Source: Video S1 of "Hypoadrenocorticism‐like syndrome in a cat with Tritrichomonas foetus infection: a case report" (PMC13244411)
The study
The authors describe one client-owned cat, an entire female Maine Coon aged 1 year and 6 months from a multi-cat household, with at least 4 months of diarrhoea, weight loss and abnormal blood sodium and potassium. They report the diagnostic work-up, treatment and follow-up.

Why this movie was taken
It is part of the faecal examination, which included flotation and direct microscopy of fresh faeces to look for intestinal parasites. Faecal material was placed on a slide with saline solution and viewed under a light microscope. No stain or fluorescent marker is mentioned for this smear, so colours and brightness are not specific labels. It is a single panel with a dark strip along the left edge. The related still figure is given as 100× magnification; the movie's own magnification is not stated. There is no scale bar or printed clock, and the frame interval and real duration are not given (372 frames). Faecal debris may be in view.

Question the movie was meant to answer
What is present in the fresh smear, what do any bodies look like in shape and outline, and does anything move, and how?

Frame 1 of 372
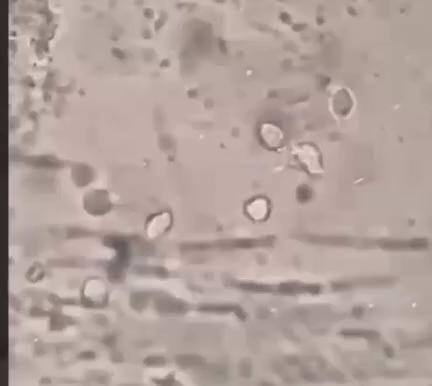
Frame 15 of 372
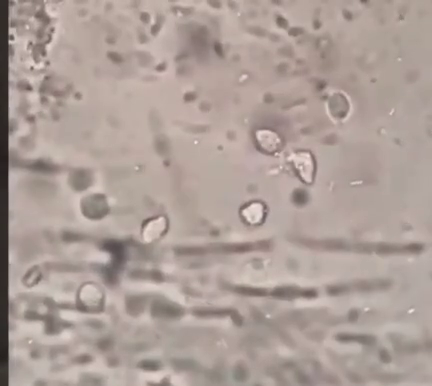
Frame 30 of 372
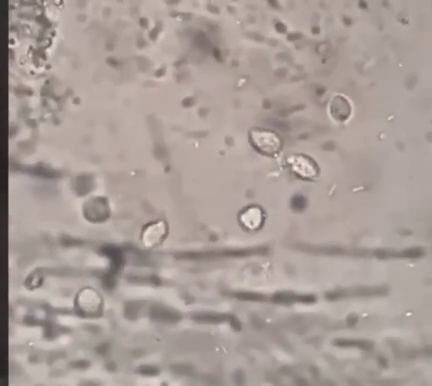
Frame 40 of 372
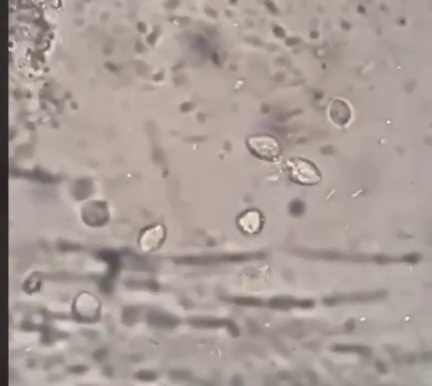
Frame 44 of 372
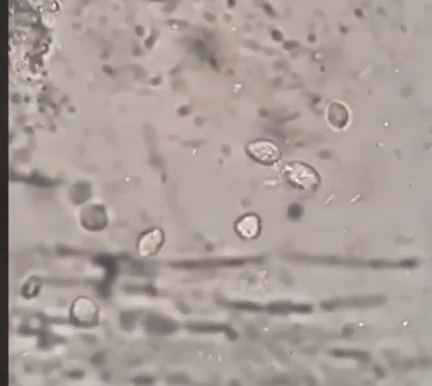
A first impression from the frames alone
Lobes travel from the free end toward the shoulder, which raises a polarity puzzle about which end is held. The logged events show lobes starting near the free pointed tip and moving back along the margin; frames 160-188 and 329-340 of the sheets show the resulting corners and raised shoulders. In trichomonads the recurrent flagellum starts at the anterior pole, and its wave would normally run from base to tip. If these lobes are crests of that wave, the free end is anterior and the cells are held by the rear, perhaps near the axostyle. If the pointed free tip is instead the axostyle end, the wave is reversed, or the lobes are not flagellar. The forked lines at the held end would then need another explanation, such as bacteria or mucus. The notes never settle this polarity, yet it is a strong test between an undulating membrane and circulating blebs.

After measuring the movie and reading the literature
Ripples run toward a stuck parasite's held end
In one cat stool smear, most ripples that could be followed on one stuck trichomonad, and some on its neighbour, ran from the free tip toward the held end, as expected if the cells are held by the rear, but which end is the front was not tested.

Which end of these cells is the front cannot be tested in this movie: no flagella, nucleus or axostyle is resolved. What can be tested is the direction in which the edge ripples.

Two neighbouring parasites stay joined to a common patch of strands while their free ends change shape. On the right-hand cell, a nub appears at the free tip, becomes a corner, climbs the margin and flattens near the held end. This is visible frame by frame at 155-164, 168-176 and 339-348, and an indentation does the same at 323-332. After removing camera drift I tracked ten events on its upper margin: six run cleanly from tip to held end, two fit poorly and two have the wrong sign. I picked these events after seeing the kymograph. Eleven of twelve separate 30-frame windows there agree in direction, and by time lag the free end leads in 15 of 44 windows and the held end in none.

Several measurements are less tidy. Three overlapping windows around frames 241-290 go the other way on the upper margin; a corner then runs along the lower margin, still from the tip. But the lower margin as a whole splits six windows to six. The left-hand cell supports the direction in seven of twelve windows and steeply in two of four events. Two control bodies are mixed, yet one control window is as strong as many of the real ones. The firm claim is therefore about one cell, with weaker support from a second. Slow sampling is unlikely to have reversed it, because single crests are followed through consecutive frames.

The proposed puzzle is mild. In Tritrichomonas foetus the recurrent flagellum runs backward along the body as the undulating membrane and the axostyle projects behind. If the lobes are its crests and the wave runs base to tip, the free end is the front and the cells are held by the rear. The nearest paper I opened says adhesion of a bovine isolate starts with the posterior flagellum. The strands may be bacteria or mucus. This reading is inferred, at about 75%. A reversed wave in cells held by the front, at about 10%, fits the motion equally. Pseudocyst-like rippling and blebs are less likely but not excluded.

The source paper asks viewers to note the undulating membrane; the passages I read give no direction. Its one figure is an unlabelled still and its supplement holds blood values. What remains new is a measured direction in a tethered faecal cell, a small addition to ordinary trichomonad behaviour.

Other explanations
1. Reversed wave (tip to base), free end = axostyle end: fits the motion equally; needs unusual beating. Leishmania does beat tip to base (abstract only). Not excluded. About 10%.
2. Pseudocyst-like cells whose internalised recurrent flagellum ripples the surface (described): not excluded, especially for the rounder cell A; against for B, the freely projecting crest at 169 and 179. About 6%.
3. Blebs or amoeboid lobes: against, sharp crests in 6 of 10 events with a steady course over 7-12 frames and 0 of 44 windows with the held end leading by lag; for, the wrong-sign fits and mixed lower margin. About 6%.
4. Undersampling or compression artefact: against, single crests followed through consecutive frames; true frame interval unknown. About 3%.
Strands at the held end: bright rods resemble free rods nearby, so bacteria or mucus suffice; posterior flagellum or axostyle among them is not excluded.

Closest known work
Nearest: PMC4364588 (passages read), feline T. foetus review: membrane along the whole body, axostyle projecting behind, adhesion of a bovine isolate begun by the posterior flagellum. Same: a rear-end hold. Differs: cultured epithelial cells, no wave direction in passages read. What is left as new: a measured direction in one faecal cell (B), weaker in a second.
PMC8630684 (opened): T. foetus recurrent flagellum runs posteriorly and forms the membrane; anatomy, no wave tracking in passages read.
PMC6005279 (opened): Maine Coon faecal smears with undulating membrane, forward motion and rippling pseudocysts; no direction or attachment.
PMC12041511 (opened): sinusoidal recurrent-flagellum beat in T. vaginalis; no direction in passages read.
PMC7595685 (not opened, abstract): Leishmania flagellum beats both ways.
PMC13244411 (source, passages read): names the undulating membrane.
Seven searches found no paper on wave direction in tethered T. foetus; weak evidence of absence.

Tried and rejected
Automatic event tracking on B's upper margin: 4 of 10 not clean, 2 of them wrong sign. Lower-margin tracking: 3 of 3 right sign but weak, and windows split 6 to 6. Lag correlation: zero lag in 29 of 44 windows, mostly common motion or no resolved lag. Direction index on A: mixed. Flicker map for anterior flagella: nothing distinct, no positive control, so not evidence of absence. Second control body: noisy segmentation. Notch at 230-232: too small. Intended final test: syntax error, no result. No randomised null and no blind scoring.

